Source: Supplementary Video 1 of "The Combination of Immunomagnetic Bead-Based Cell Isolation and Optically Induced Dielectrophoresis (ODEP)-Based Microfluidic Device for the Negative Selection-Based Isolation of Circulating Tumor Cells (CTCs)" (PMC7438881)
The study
The authors test whether projected light images in a microfluidic chip under an AC voltage can act differently on SW620 cancer cells (model CTCs) and on Jurkat cells (model leukocytes) carrying anti-CD45 magnetic microbeads.

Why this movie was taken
It documents the first ODEP step, cited jointly with Video 2; how the two differ is not stated. Single top view, apparently without fluorescence. Labels mark the main microchannel (1.0 mm wide, carries the sample) and side microchannel (500 µm wide, for collection). Yellow is projected light: a static bar (3.9 mm by 100 µm) at 15° to the flow, plus a grid and rectangle in the side channel that the text does not explain. Stated settings for this step: 10 Vpp, 3 MHz, 50 nm beads, 1.0 µl/min; samples contained 5 or 10% SW620 cells (which one is shown is not stated). No scale bar, clock or frame interval is given.

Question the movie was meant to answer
What do cells flowing in the main channel do when they reach the light bar, and where do they go?

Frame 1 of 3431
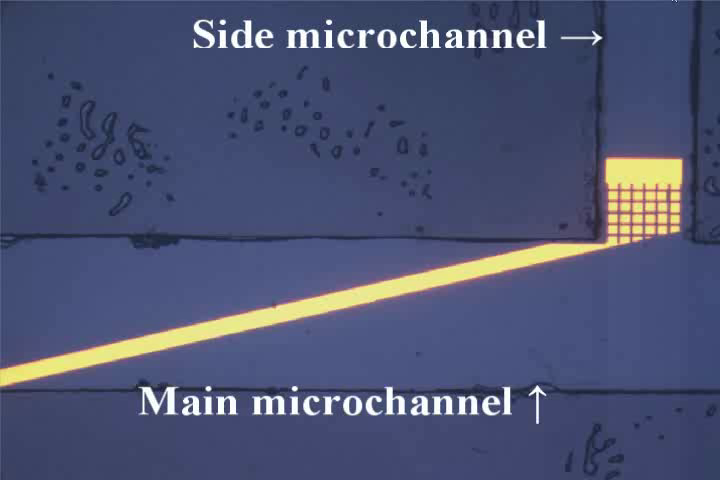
The system is a mixed suspension of SW620 colorectal cancer cells and Jurkat T cells, the latter carrying anti-CD45 beads because leukocytes display CD45 and carcinoma cells generally do not. In devices like this, light makes a photoconductive floor locally conductive, so the AC field becomes uneven at the edge of the light. Each cell polarises there according to its membrane capacitance, cytoplasmic conductivity and size. At megahertz frequencies in low-conductivity medium, viable mammalian cells are usually drawn toward light. That pull grows roughly with radius cubed while drag grows with radius, so larger cells are held better. Size alone need not favour the cancer cells here: related studies measured SW620 at about 10.5 µm [PMC6266761] and Jurkat at about 14 µm with or without beads, with no significant bead effect on the pull [PMC10745986]. The test is whether a held cell slides along the slanted bar into the side microchannel while a weakly held one crosses it and stays in the main stream.

At this moment the sorter is set but has essentially no visible load. The bar crosses the main microchannel obliquely and ends at the side-channel mouth, where the grid probably receives diverted cells. Only a few faint specks lie in the main channel, too indistinct to call cells or to assign a type, and no cells are seen gathered on the light. The outlined blobs outside the channels belong to the chip. A single frame cannot show flow or confirm that the voltage is on.

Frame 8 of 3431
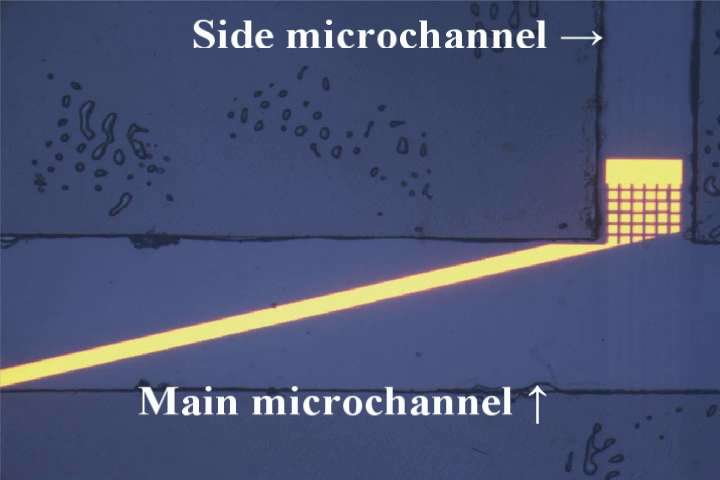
The sorter has not visibly acted on any cell over these seven frames. No SW620 or Jurkat cell can be followed arriving at the bar, sliding along it or entering the side microchannel, and none has gathered on the grid. The dark speck on the bar and the one in the main channel stay where they were, so they are more likely adherent debris or chip marks than cells carried by the stream. A faint spot just below the grid is too weak to call a cell.

This says nothing yet about how strongly either cell type is held. The interval is very short, and cells may simply be sparse or hard to see without a label. Flow and voltage also remain unconfirmed, because no drifting cell reports them. The sharper look of the chip is a video-compression effect, not a change in the sample.

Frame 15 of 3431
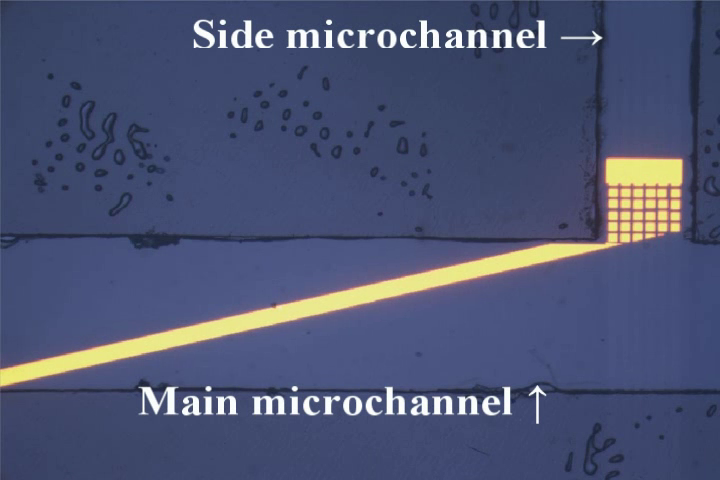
The cells still show no response, but the light landscape has begun to change: the grid's dark lines have shifted slightly toward the inside of the side microchannel, while the slanted bar and channel walls hold still, so this is not camera or stage drift. In optically induced dielectrophoresis the field gradients follow the edges of the light, so moving those edges would carry along any cell held on them. The grid is therefore probably a stepping conveyor that draws cells delivered by the bar deeper into the collection channel, rather than only a passive receiving zone as I suggested earlier. One small shift of a repeating pattern cannot establish its speed or even its direction.

No SW620 or Jurkat cell can be seen riding it. The specks on the bar and in the main channel remain fixed, which favours adherent debris. The faint spot below the grid is no longer distinct, but it was too weak to treat as a cell captured or washed away.

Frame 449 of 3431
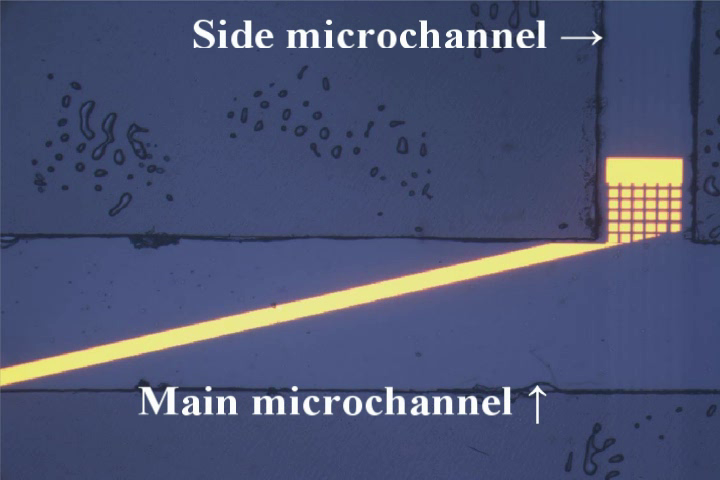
The sample has begun to arrive, and the flow direction is now clear: about twenty faint specks, which move and so are cells, are travelling along the main microchannel toward the side-channel junction. Most are still in the wedge of channel between the wall and the slanted bar, so they have yet to meet the light. None has passed the part of the bar near the junction.

The first response to the light is already visible. From about frame 350 a few specks that reached the bar did not cross it but turned and crept along its downstream edge toward the side microchannel, and one is partway along now. That is how a cell attracted to light should behave: drag carries it across the bar until the gradient at the far edge stops it, leaving the component of drag along the bar to move it. The field is therefore very probably on. Nothing identifies these cells as SW620 or bead-carrying Jurkat.

The grid's cross-lines keep gliding inward within a fixed outline, advancing one spacing (roughly 75 µm) about every 56 frames, which makes it a conveyor that has no visible load yet. The ring just outside the grid never moves, so it is a mark on the chip, as is the dark speck on the bar.

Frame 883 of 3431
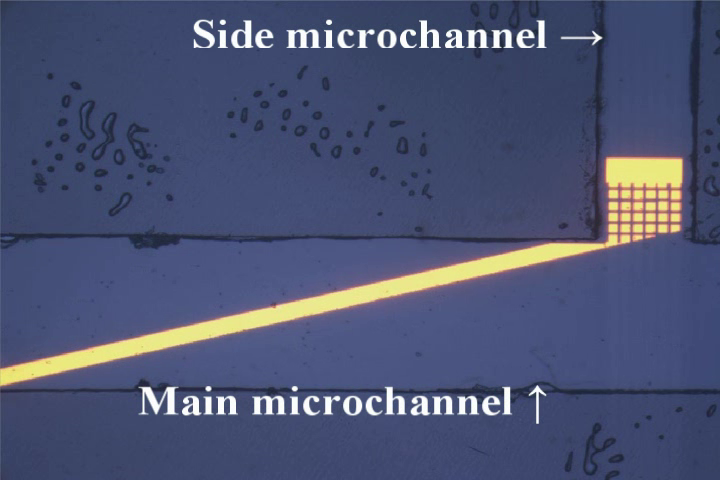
The sorter is now splitting the stream. Many cells reach the bar, cross it with little delay and continue in the main microchannel; the first passed near the junction around frame 600, and at least fifteen have been followed past it since. Others stop at the bar's downstream edge and ride it toward the side microchannel, about a dozen at once now. Riders advance at roughly three-quarters of the speed of freely carried cells, as expected when attraction to light cancels the drag across the bar and leaves only part of it to push them along.

The second stage has started too. From about frame 700 riders passed from the end of the bar onto the grid, and individual cells then moved inward at the same pace as the gliding cross-lines, so the moving gradients are carrying them. About five are on the grid, the foremost in its inner rows, and the rectangle is still empty.

The different fates show that the pull is close to the drag for this mixture, so small differences in size, height above the floor or membrane properties could decide them. Whether riders are SW620 and crossing cells Jurkat cannot be read here.

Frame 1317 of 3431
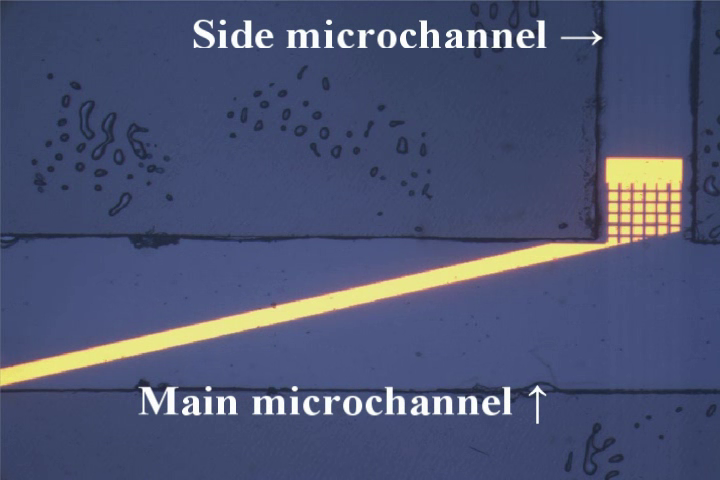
The sorter is now completing the transfer: cells carried by the grid have been entering the light rectangle deeper in the side microchannel since about frame 955, and around six are held there. Each keeps pace with the gliding cross-lines over the grid, taking roughly 300 frames, then slows on entering the rectangle, where no moving gradient pushes it. Some stop at the far edge, as expected if attraction at the boundary opposes escape. The side channel beyond looks empty.

Most cells are not diverted. The main stream was at its densest in this interval, and dozens crossed the bar and continued past the junction, greatly outnumbering those that reached the rectangle. Riders still line the bar's downstream edge, about eight at once now, so steering continues. A few cells also leave the downstream corner of the side-channel mouth and rejoin the main stream, so the handover is probably somewhat leaky.

Bead-carrying Jurkat cells should dominate this mixture, so most crossing cells are probably Jurkat, but nothing here identifies either group or excludes lost SW620.

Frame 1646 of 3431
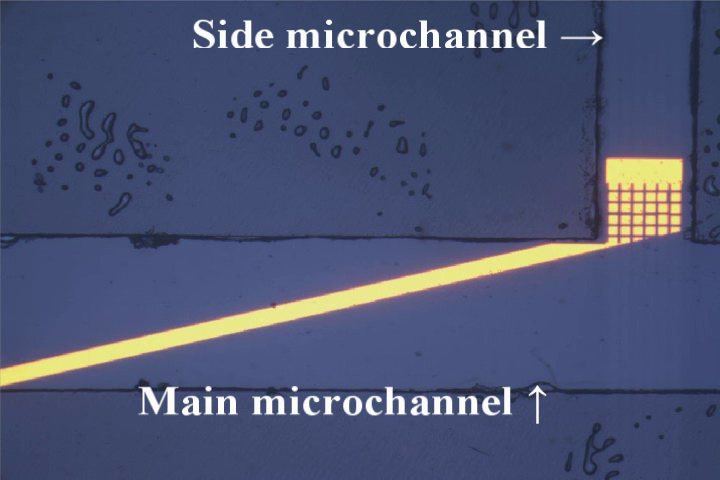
The sorter is still delivering cells: the rectangle's load has grown from about six to about ten, and further cells are being carried up the grid. Several held cells lie near the grid-side border, where arrivals enter, and the side channel beyond still looks empty.

The handover from bar to grid has begun to fail. Cells still ride the bar's downstream edge, about six at once, but from about frame 1560 some come off it roughly 250 µm short of the grid, where the channel wall cuts off the bar and its lit width narrows. They drift past the side-channel mouth and curve back into the main stream. A narrower strip of light probably gives a weaker hold, but the strip has not changed, so something else must differ from earlier, such as the flow at the junction, the voltage or the cells themselves.

Fewer specks now pass the bar, and fewer arrive upstream as well, so a thinning sample explains the fall better than improved capture. The persistent dark speck midway along the bar behaves like adherent debris. Whether the held cells are SW620 or some Jurkat remains unresolved.

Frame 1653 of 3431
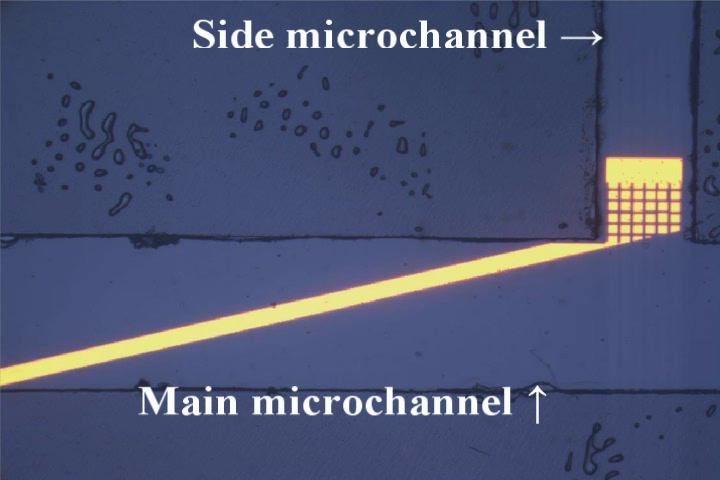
The sorter shows plainly how cells are steered. About six specks sit on the bar's downstream edge, and over this interval they all advance toward the side microchannel together, each by roughly 50 µm, without leaving the edge. A cell attracted to light should ride exactly there: drag pushes it across the bar until the gradient at the far edge stops it, leaving only the drag component along the bar to move it. Because several cells move by a similar amount and none crosses, the match is secure even over so few frames.

The grid lines shift inward by a small fraction of their spacing, carrying a few cells with them, and the cells gathered at the rectangle's grid-side border hardly move, consistent with retention.

Not every speck in the main microchannel is a passing cell: at least one stays put, and the faint ring below the grid is a fixed mark on the chip.

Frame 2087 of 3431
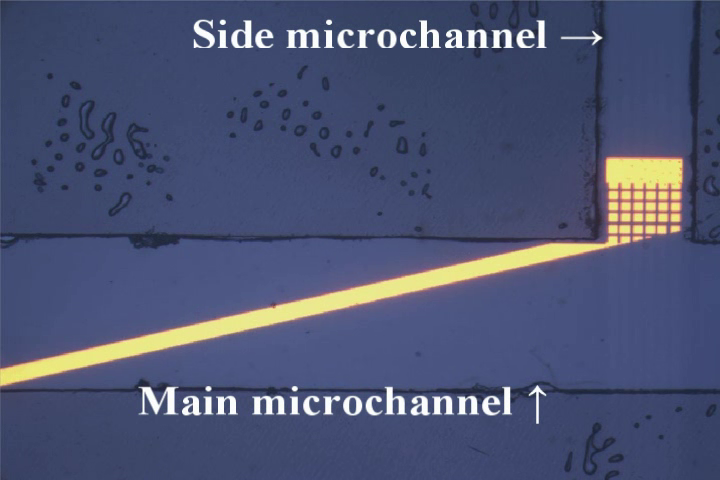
The sorter has accumulated cells: the light rectangle now holds about fifteen, up from about ten, as the last cells on the grid were carried in. They are spread through the interior and along the far and downstream edges instead of sitting mainly at the grid-side border. Inside uniform light the gradient is weak, so cells drift until the boundary stops them. Cells polarised side by side by a vertical field also repel, which may help keep them apart. The side channel beyond still looks empty.

New capture has almost ceased, for two reasons. Fewer cells arrive in the main microchannel, so the sample is thinning. And most cells that do ride the bar are no longer handed to the grid: at least five have left its downstream edge short of the junction, drifted slowly past the side-channel mouth and curved back into the main stream. Steering by the bar therefore still works while collection at its end mostly does not. Lost riders were attracted to light and could include SW620, but cell identity is untested.

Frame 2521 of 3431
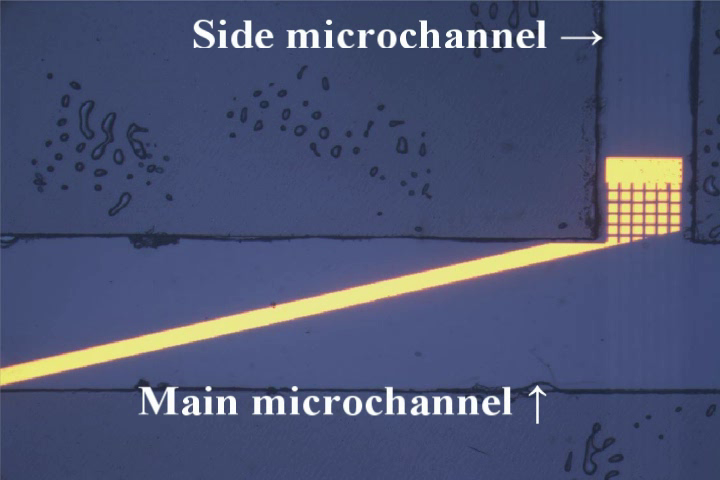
The sorter has moved from filling to holding: the light rectangle keeps about fifteen cells with no clear gain, and no new cell travels up the grid. The held cells now lie more in the downstream half, with a column of about four evenly spaced along the downstream side edge, and fewer remain in the middle. What is probably one cell drifts from the upstream half toward the downstream side, so a slow push in that direction is more likely than undirected wandering. The side channel beyond still looks empty.

The lull in capture is not simply a lack of cells. The sample is sparse, but about three cells steered along the bar in this interval came off before the grid, passed the side-channel mouth and returned to the main stream. One is caught in close view around frame 2270, leaving the lit edge and drifting into the dark channel. Another cell is riding the bar now.

The grid lines keep gliding with no new load. The few remaining specks in the main microchannel mostly hold their positions, as adherent material would, but at least one crossed the bar and was carried away.

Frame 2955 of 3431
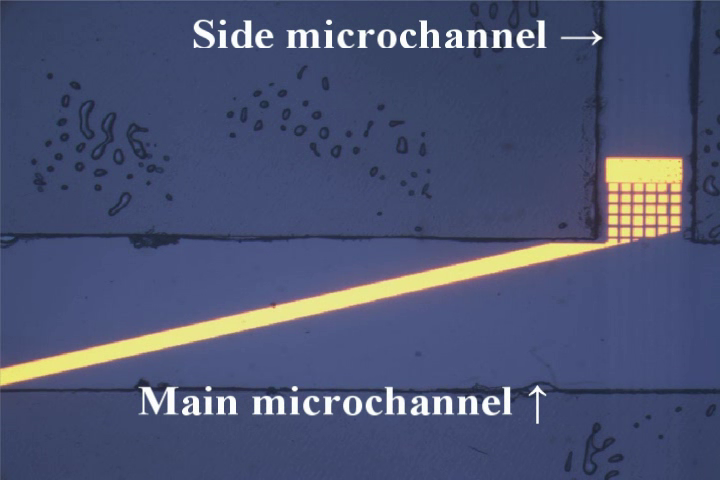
The sorter is still holding its catch, and the held cells are packed toward one side of the light rectangle. They lie mostly in its downstream half, close to that edge, with a few along the grid-side border and far edge, while the rest of the upstream half is nearly clear. A steady push is likely, perhaps a slow eddy dragged into the side microchannel by the main stream, with attraction to light stopping cells at the boundary. The cells crowd without visibly merging and stay fairly evenly spaced along the edge, as expected if similarly polarised cells in one plane repel each other, a behaviour found in simulations [PMC6190311]. The side channel beyond still looks empty, and the number held has not risen.

New supply is slight, and what arrives is lost. Two cells rode the bar's downstream edge in this interval, but both came off short of the grid and passed the side-channel mouth into the main stream. The dark speck newly present past the bar is also a cell: it crossed the light and is moving downstream with the flow, and another is approaching the bar. Their type cannot be told.

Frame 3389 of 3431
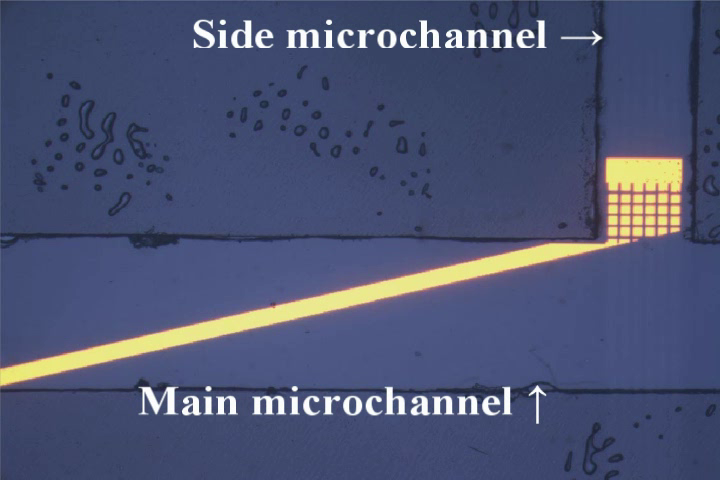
The sorter is mainly retaining its catch: the held cells stay in the downstream half of the light rectangle, with a few along the far edge and near the grid-side border, and none is visible in the side channel beyond. Their persistent crowding favours a sustained weak push against an attractive light boundary, although its source remains a guess.

The border cells show how the grid-side barrier works. Each time the innermost row of light squares joins the rectangle, cells at that border move out a few tens of micrometres into the added light, then are herded back as the dark line behind it closes in. This repeats about every 56 frames, once per grid spacing. The barrier is therefore remade with each cycle rather than fixed, and these cells are still mobile, not stuck to the floor. Some are briefly caught in the innermost row and carried back.

Nothing new is collected. Two more cells rode the bar in this interval, left it short of the grid and were carried past the side-channel mouth, and the cell seen past the bar earlier was swept away. The movie supports light-guided diversion and retention, but not that SW620 cells were selected over Jurkat.

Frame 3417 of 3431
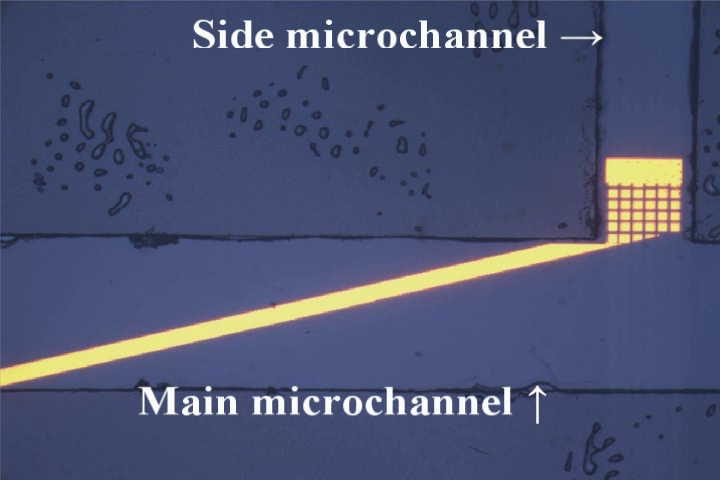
The sorter keeps holding its catch while the conveyor advances. The dark cross-lines move toward the light rectangle in small, same-direction increments, covering nearly half their spacing over this interval, a steady glide. The row of light joined to the rectangle shortens as the dark line behind it closes in. A light-attracted cell in that row is herded inward by this trailing gradient, so it need not cross a dark gap, but no new cell is handed over.

The held cells remain mainly in the downstream half and near the grid-side border. Fewer look distinct in the interior, but video compression could hide such weak contrast, so this is not evidence of loss. A couple of faint spots farther inside the side microchannel do not move, so they do not report escape. The bar carries no rider now, but the last cell it steered is drifting past the side-channel mouth outside the grid and curving back toward the main stream instead of being collected. Cell identity remains untested.

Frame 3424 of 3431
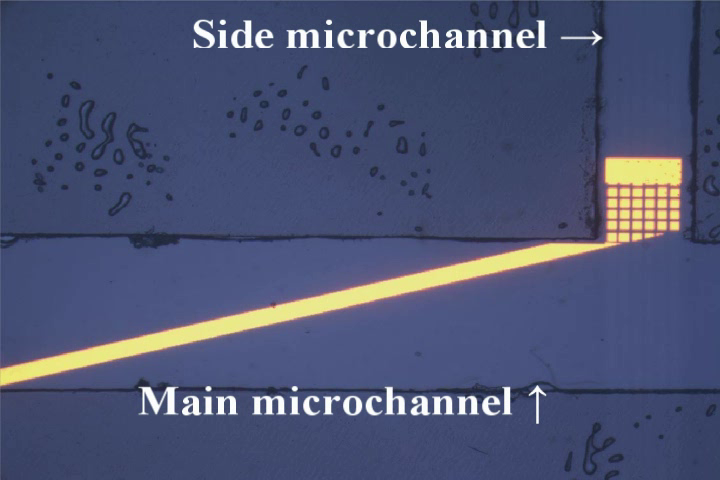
The sorter is still holding its catch, with no visible arrival in the rectangle or escape from it. The held cells remain most numerous in its downstream half and near the grid-side border, but a thin row is also distinct along the far edge, reaching into the upstream half. The catch therefore lines several light boundaries, as expected if attraction at the edge stops cells wherever they reach it, with a weak push biasing most to one side.

The grid's cross-lines glide inward by another small fraction of their spacing, so the conveyor keeps running, but it has no new cell to carry. The bar delivers nothing new. The most recent cell to ride it is now beyond the side-channel mouth and moving away downstream, so the main stream is still flowing; other specks past the bar hold their places, as adherent material would. Whether the held cells are SW620 or Jurkat remains unknown.

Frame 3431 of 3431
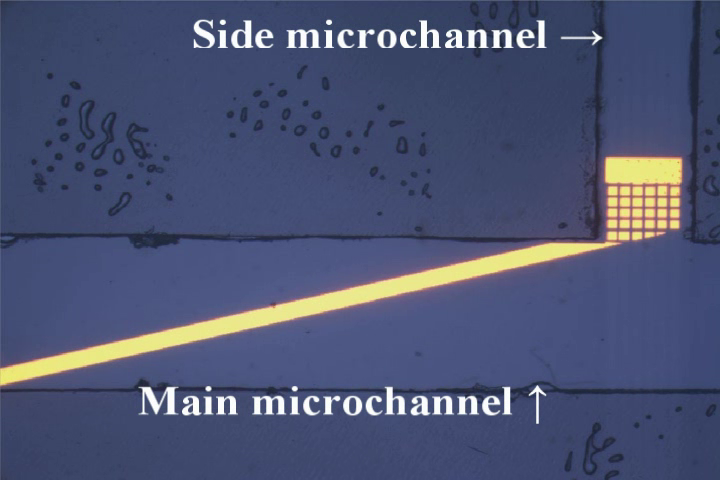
The sorter ends the movie holding its catch, with no visible arrival in the rectangle or escape from it. The row of cells along the rectangle's far edge keeps its arrangement, and others remain near the downstream edge and the grid-side border. The specks just inside that border look fainter again, but contrast there has come and gone before, so this is not loss. Holding still fits attraction at the light boundary. The border cells have kept shifting with each grid cycle, so they are not stuck; those on the far edge could be, and switching off the light or voltage would tell.

The grid's cross-lines glide inward by roughly a tenth of their spacing, carrying no new cell. The bar is empty, and the last cell it steered continues away from the side-channel mouth with the main stream.

Overall, the movie shows some cells being diverted along the bar, carried inward by the grid and kept in the rectangle, many more crossing the bar, and later riders being lost at the handover. Without a label, it cannot show that the collected cells are SW620.

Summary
The sorter uses light to pattern an AC field. Cells polarise at light edges according to membrane capacitance, cytoplasmic conductivity and size, and those attracted strongly enough resist drag. A held cell then slides along the slanted bar toward the side microchannel.

Times are frame numbers, as the movie gives no clock. At 1–15 the system carried no visible cell load. Cells then streamed along the main microchannel, and from about 350 some rode the bar's downstream edge at roughly three-quarters of the free speed while many others crossed. Riders reached the grid from about 700 and were carried inward at its own pace, one spacing per 56 frames or so. They entered the light rectangle from about 955, which held around 6 cells at 1317, 10 at 1646 and 15 at 2087. From about 1560 riders began to come off the bar just short of the grid, and after about 1800 those followed were lost past the side-channel mouth. The sample also thinned, so the catch stopped growing; it crowded into the rectangle's downstream half and stayed to the end. No cell was seen escaping into the side channel beyond.

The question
Largely answered for what the cells do. Cells take one of three routes. Many cross the bar and continue in the main stream: at least a hundred were followed, mostly between 600 and 1800. Some stop at the bar's downstream edge, ride it, cross the grid and stay in the rectangle, about fifteen in all. Others ride the bar but miss the grid and rejoin the main stream, at least a dozen after 1560. Single cells can be followed along the bar and along the grid, so this route is seen, not only inferred. Video 2, a closer view that appears to be of the same step, shows round cells on the same edge, grid and rectangle.

Without a label, the movie cannot show that diverted cells are SW620 or crossing cells Jurkat, nor what fraction of either was recovered. Size alone is a poor guide: related work measured SW620 at about 10.5 µm [PMC6266761] and Jurkat at about 14 µm [PMC10745986].

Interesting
1. The handover from bar to grid fails late. Riders leave the edge roughly 250 µm short of the grid, where the wall cuts off and narrows the bar, yet the light there had not changed since riders crossed it safely. A shift in junction flow, in voltage or in the cells could explain this. The loss is certain, its cause is not. Tracer beads at the junction, or a wider bar end, would test it.

2. The held cells crowd into the rectangle's downstream half yet stay apart, evenly spaced along its edges. A weak eddy driven by the main stream could push them, and similarly polarised cells in one plane repel each other in simulations [PMC6190311], which would limit clumping. Varying voltage would show whether spacing follows field strength; beads with the voltage off would show the eddy.

3. Cells at the rectangle's grid-side border move out and back with each grid cycle, so they remain mobile and the barrier there is remade each time. Cells on the far edge might instead be sticking to the floor. Switching off the light should release held but not stuck cells; a viability dye and EpCAM/CD45 labels would add their condition and identity.

